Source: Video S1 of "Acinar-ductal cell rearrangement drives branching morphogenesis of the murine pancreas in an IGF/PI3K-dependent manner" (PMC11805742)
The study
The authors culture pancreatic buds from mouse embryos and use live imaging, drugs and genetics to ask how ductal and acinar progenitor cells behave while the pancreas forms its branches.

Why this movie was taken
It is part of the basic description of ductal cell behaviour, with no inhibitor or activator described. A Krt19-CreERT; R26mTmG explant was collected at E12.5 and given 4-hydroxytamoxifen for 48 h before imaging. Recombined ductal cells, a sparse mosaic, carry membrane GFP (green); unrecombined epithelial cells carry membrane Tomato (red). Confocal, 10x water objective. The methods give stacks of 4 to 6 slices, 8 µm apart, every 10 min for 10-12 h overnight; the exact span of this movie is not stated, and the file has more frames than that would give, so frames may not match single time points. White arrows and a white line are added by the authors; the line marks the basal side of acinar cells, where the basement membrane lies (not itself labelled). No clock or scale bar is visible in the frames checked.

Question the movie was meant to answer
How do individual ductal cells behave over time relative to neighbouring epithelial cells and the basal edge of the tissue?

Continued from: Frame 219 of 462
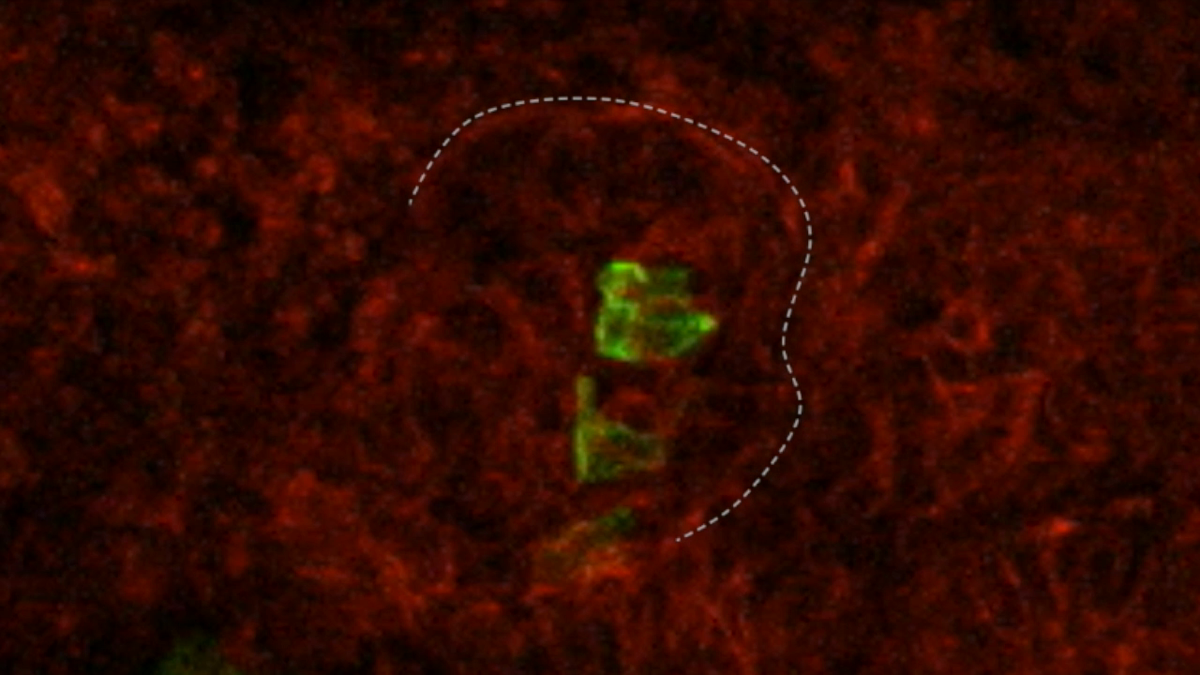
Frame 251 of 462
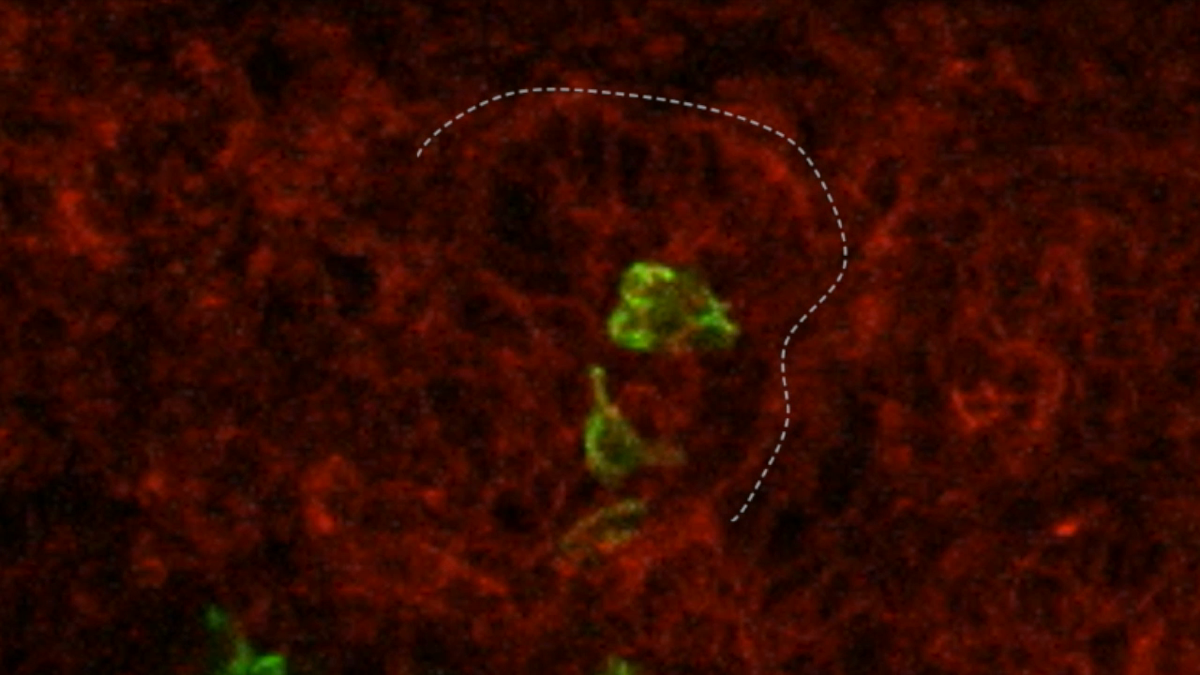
The ductal pair is still remodelling as a compact group beneath the acinar cap. Its two stacked lobes first flatten, then from one image to the next become a rounded cluster of small GFP-outlined compartments, with a short forked tip facing the flank's dip. The cells may be interlocking or folding their membranes. The straight, pale line briefly crossing the group is too uniform to count as a new division.

The tip gains slightly on the dip, although the cell bodies and trailing cell move the same way, so some of this is shared drift. A gap remains, so basal contact is still not shown.

The marked acinar shoulder now bulges farther out above the dip, but the line was redrawn before the tissue under it changed. No outward expansion of the cap is therefore seen, and the case for a deepening cleft rests on the drawing. Tall acinar cells stand side by side along the basal edge.

The trailing ductal cell becomes flask-shaped, keeping its thin process toward the pair. That process persists while the body rounds, so it is probably a real protrusion.

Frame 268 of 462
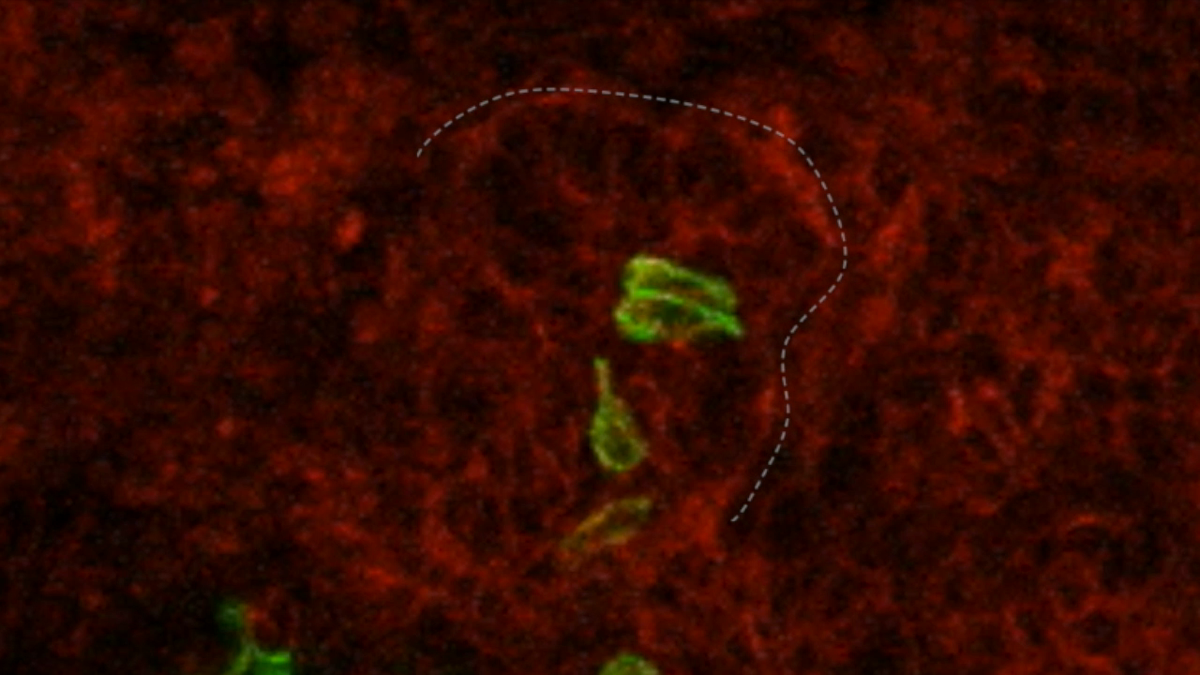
The ductal pair resolves again into two elongated cells lying side by side. From one image to the next the cluster of small compartments becomes two stacked lobes, with a strong GFP seam running along them toward a point that faces the flank's dip. This favours temporary folding or overlap over another division as the source of the earlier compartments. Keeping a long shared contact while their outlines change suggests that the two cells adhere strongly, probably through E-cadherin junctions, which are not labelled here.

The point gains very little on the marked basal edge and still stops short of it, so basal contact remains unshown.

The trailing ductal cell loses its side extension and becomes a smooth teardrop, but keeps its thin process toward the pair, which supports a real, lasting protrusion. Pair and trailing cell shift slightly toward the cap with a similar gap, so shared tissue movement is likelier than migration. Nothing further changes after this step, probably because the image is held.

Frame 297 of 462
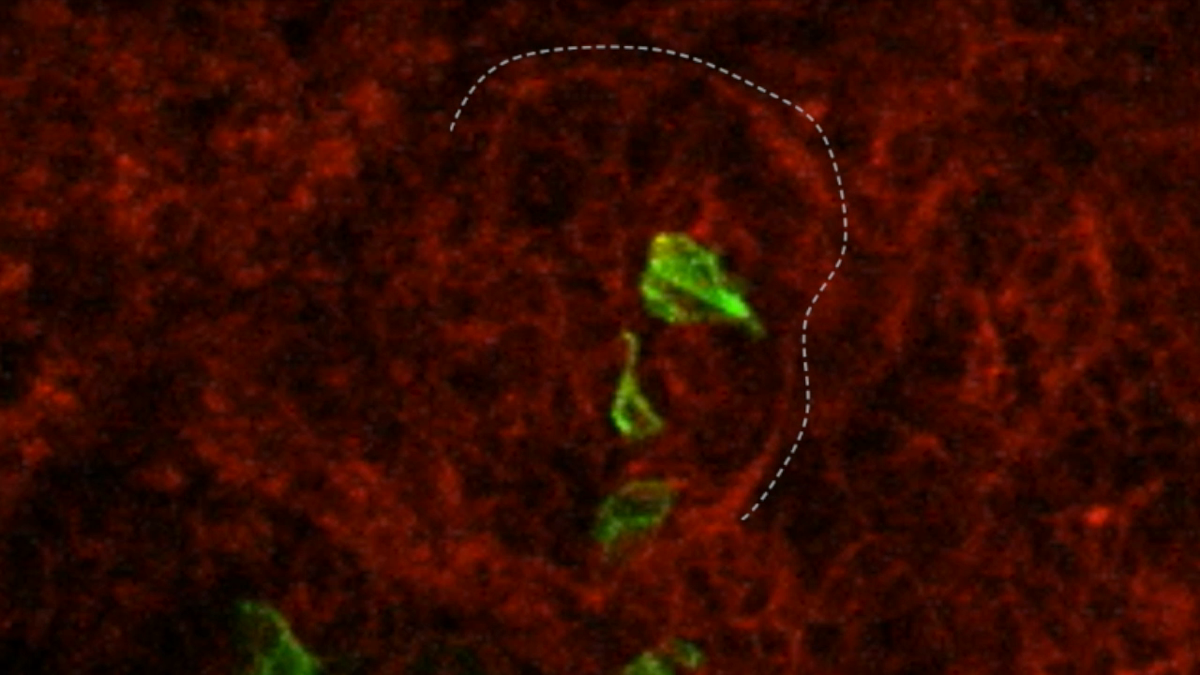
The ductal pair gathers its outer ends into one tapering wedge aimed at the flank's dip, probably by actin-driven extension along the contact the two cells share. First the blunt end narrows and two faint GFP-positive prongs appear beyond it. The prong toward the acinar shoulder is then lost from view, while the other remains as a dim tip. This could be probing followed by selection of one direction, although a focal shift could hide a prong. GFP brightens just behind the tip, where membranes converge, which fits folded or tightly pressed membrane.

The pair shifts outward as far as the wider Tomato-positive tissue does, so drift explains the advance. The gap to the dip barely closes, and contact remains unshown.

The redrawn dip is shallower, but the line has varied more than any visible Tomato-positive edge, so this says little about whether a cleft is progressing.

The trailing cell's body shrinks to a small triangle, but its process persists with a hooked end, again supporting a lasting protrusion.

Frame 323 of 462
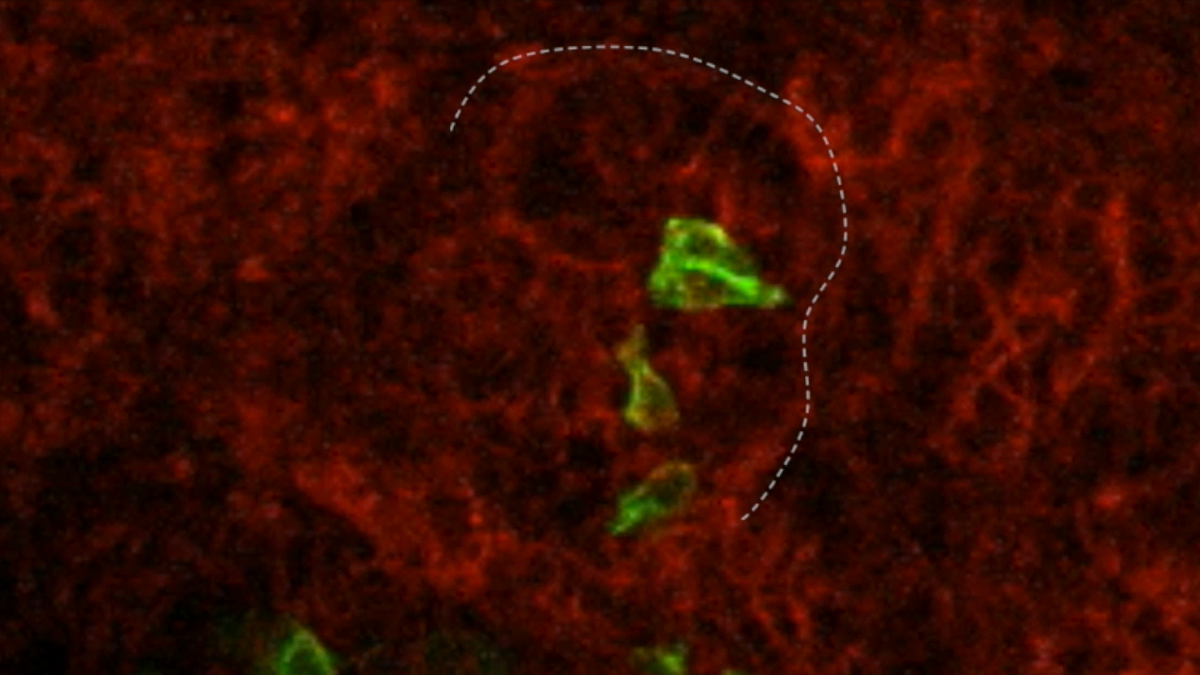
The ductal pair renews its reach toward the flank's dip, probably by repeated actin-driven extension. The dim point first gives way to a blunt, bright end that swings round to face the dip, while the cell bodies barely move. A short, fine tip then reappears, and the pair broadens behind it into a wedge. This reorientation weakens my idea that one direction had been selected.

The tip now comes closer to the marked basal edge than at frame 297. However, the pair, the trailing cell and the ductal cell behind it shift the same way, while the line stays fixed, so shared tissue movement explains much of the approach. The tip gains a little beyond that, but a gap of about a fifth of the original ductal cell's length remains and basal contact is unproven.

The GFP seam persists, so the two cells probably keep their contact. The trailing cell broadens and its process becomes stubbier, perhaps through partial retraction or by partly leaving the plane.

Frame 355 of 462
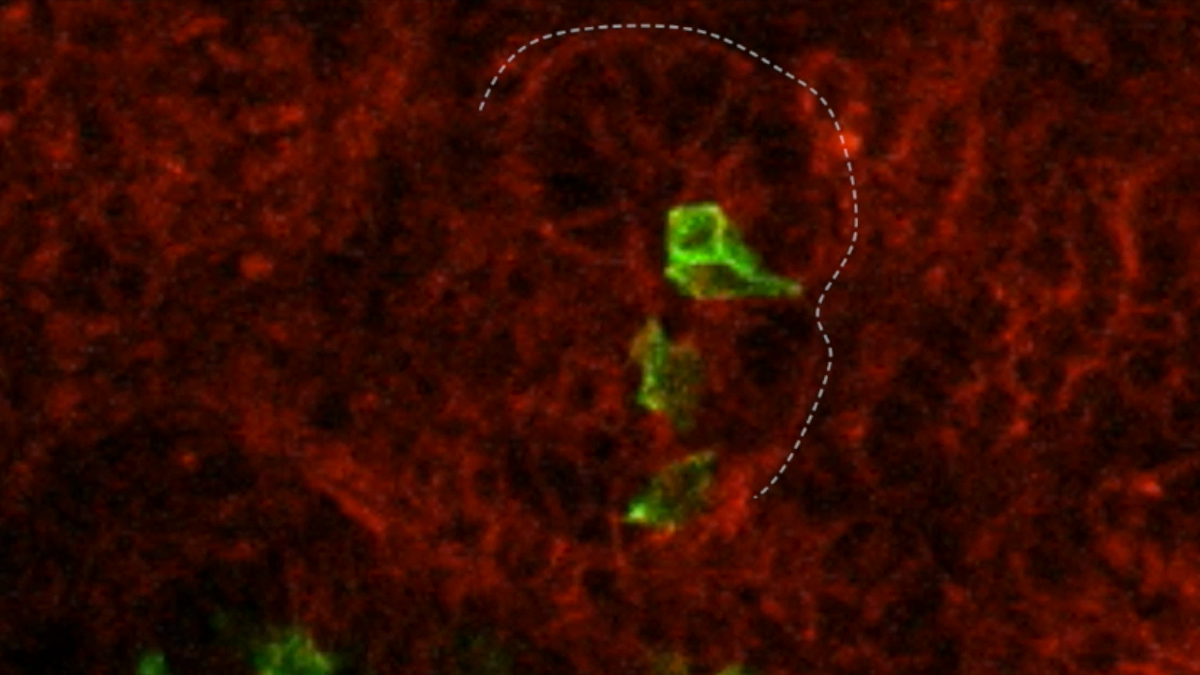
The ductal pair keeps reaching toward the flank's dip, but its extension is now carried mainly by the lower cell, which tapers to a fine tip, while the GFP outline behind it closes into a compact, boxy compartment. GFP seams meet in a Y between this compartment, a narrow wedge and the lower cell, so a third cell or a folded part of the upper one is possible; nothing here identifies another division.

The tip has not closed the gap. It moves outward about as far as the surrounding tissue drifts, and the basal edge is redrawn too, so basal contact remains unshown.

The marked dip is narrower and sharper, but it was redrawn while the image beneath was held, so it is not evidence that the tissue folded. Acinar membranes fan inward from the cap toward the pair, supporting its position near their apical ends.

The trailing cell loses its flask shape and stubby process; its dim, speckled side is probably membrane seen face-on, so a focal change may contribute. The later stillness is probably a held image.

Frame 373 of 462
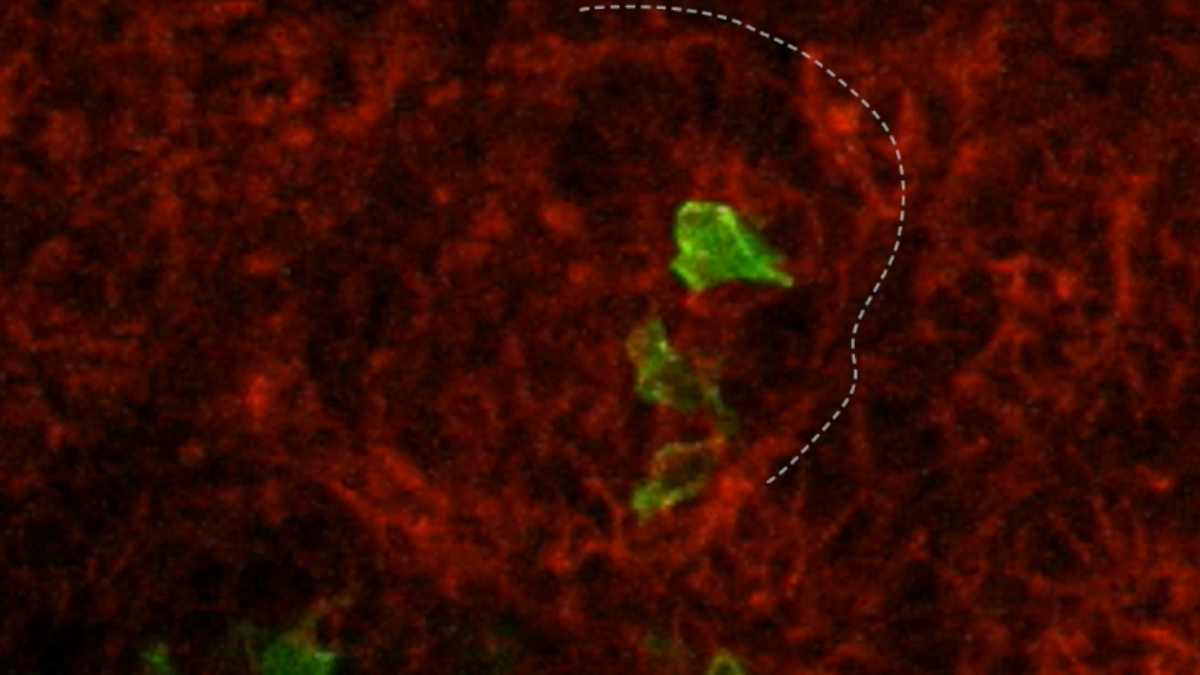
The ductal pair draws into a compact wedge while still pointing toward the flank, probably by partial retraction and cell repacking. Its boxy compartment first gives way to a broader, filled outline, then the internal GFP seams fade into a more even signal and a short, narrow tip remains. The loss of the Y-shaped seam weakens my idea of a third cell, although membrane seen face-on could hide real boundaries.

The tip draws back slightly and the ductal bodies barely shift. The gap to the marked edge more than doubles, but mainly because the line was redrawn farther out; the Tomato-positive tissue itself hardly moves, so this does not show the acinar cap growing past the pair. The shallower, broader dip likewise comes from the drawing.

The rearmost ductal cell first shows a thin process ending in a faint GFP spot. A spot then remains in nearly the same place at the end of a process from the trailing cell, so the two cells may be meeting there, but its owner is unclear.

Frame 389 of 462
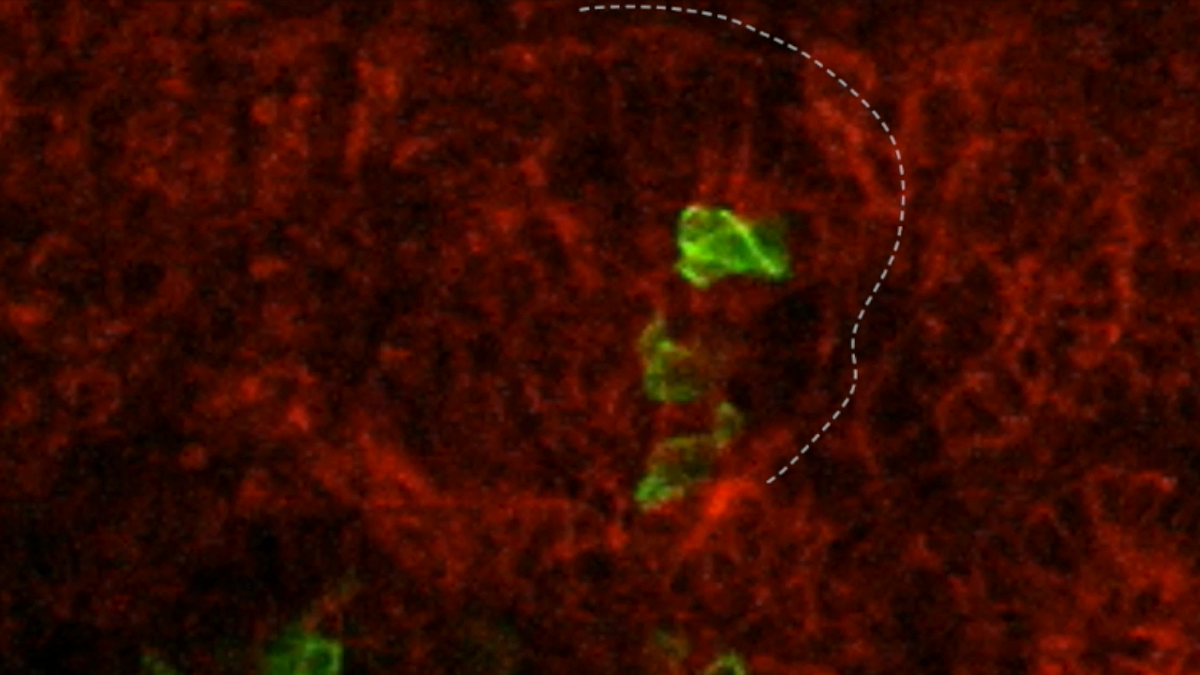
The ductal pair is again repacking in place, and its two-cell structure re-emerges. From one image to the next the compact wedge becomes a squarer group. A strong GFP seam runs diagonally from its cap-facing side to its outer end, separating a brightly outlined rear compartment from a dimmer lobe nearer the flank. The earlier even signal therefore probably hid a contact that persisted, seen face-on, rather than marking its loss. The narrow tip becomes a blunt end, as expected if a protrusion retracts or is filled in by the dim lobe. The surrounding Tomato-positive tissue changes little, which favours real remodelling over a change of plane.

The outer end barely moves and the marked basal edge is unchanged, so the gap remains and basal contact is still unshown.

The trailing cell loses its rearward process, while the rearmost cell now carries a GFP knob near the earlier spot. This favours the rearmost cell as the spot's owner, though the two may have met there. No further change follows, probably because the image is held.

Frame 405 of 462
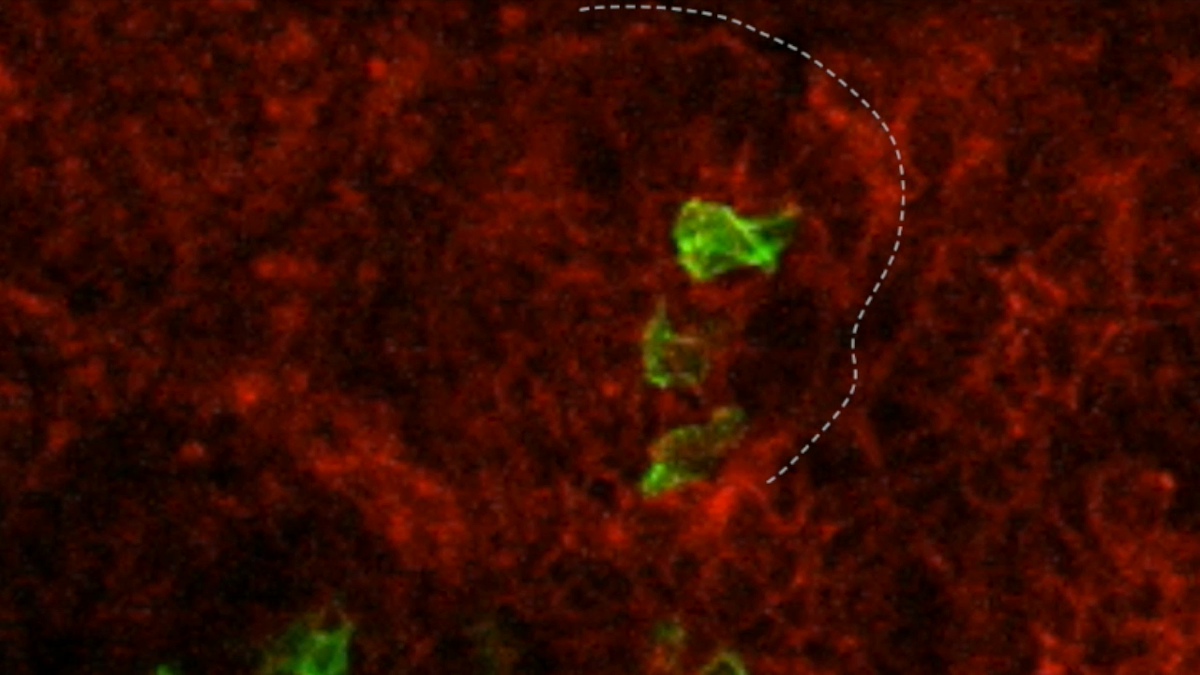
The front ductal cell sends out a new narrow point, angled toward the acinar shoulder, so the pair is probing again after its blunt phase. From one image to the next its dim lobe sharpens into this point, while a bright corner remains below it, giving the outer end a fork. Actin-driven extension is likely, though the point may partly have come into focus. The diagonal GFP seam persists, supporting a lasting contact between the two cells. Tomato overlaps GFP at the very tip, as expected where it presses against an acinar neighbour.

The point changes direction more than reach: it gains almost nothing outward on the unchanged basal edge, so basal contact remains unshown. The pair and trailing cell shift slightly toward the cap while tissue at a distance hardly moves, so this small advance is local repacking or movement of their immediate surroundings, not drift of the whole explant.

The trailing cell becomes a boxier outline but keeps its thin process toward the pair. The rearmost cell's knob merges into a thick arm, which supports it as the owner of the earlier spot. Nothing changes afterward, probably a held image.

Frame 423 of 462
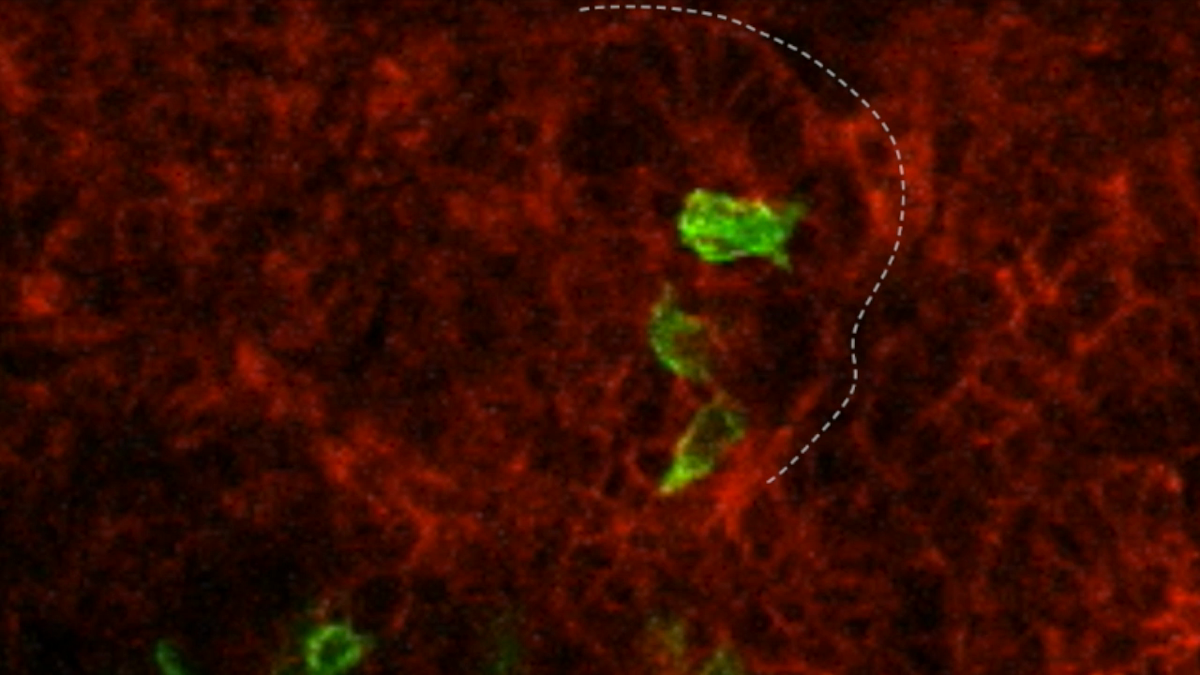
The ductal pair keeps probing in place, replacing one protrusion with a two-pronged front. In a first step, the point toward the acinar shoulder fades into a dim, slightly longer tip overlapping Tomato; in a second, the pair becomes a compact block with two short prongs, one toward the shoulder and one toward the dip. Actin-driven extension and retraction probably underlie this, although a focal shift could contribute. The diagonal GFP seam gives way to several lengthwise streaks, so the boundary between the two cells is no longer clear, but they stay together.

The ductal cells shift slightly toward the cap together, and a gap to the unchanged basal line remains. Sharper acinar membranes fan toward the pair, again supporting a position near their apical ends.

The trailing cell curves into a crescent, and the rearmost cell narrows to a spindle. A thin strand now nearly or fully bridges them and persists through both steps, strengthening the case that they meet, though its owner is uncertain.

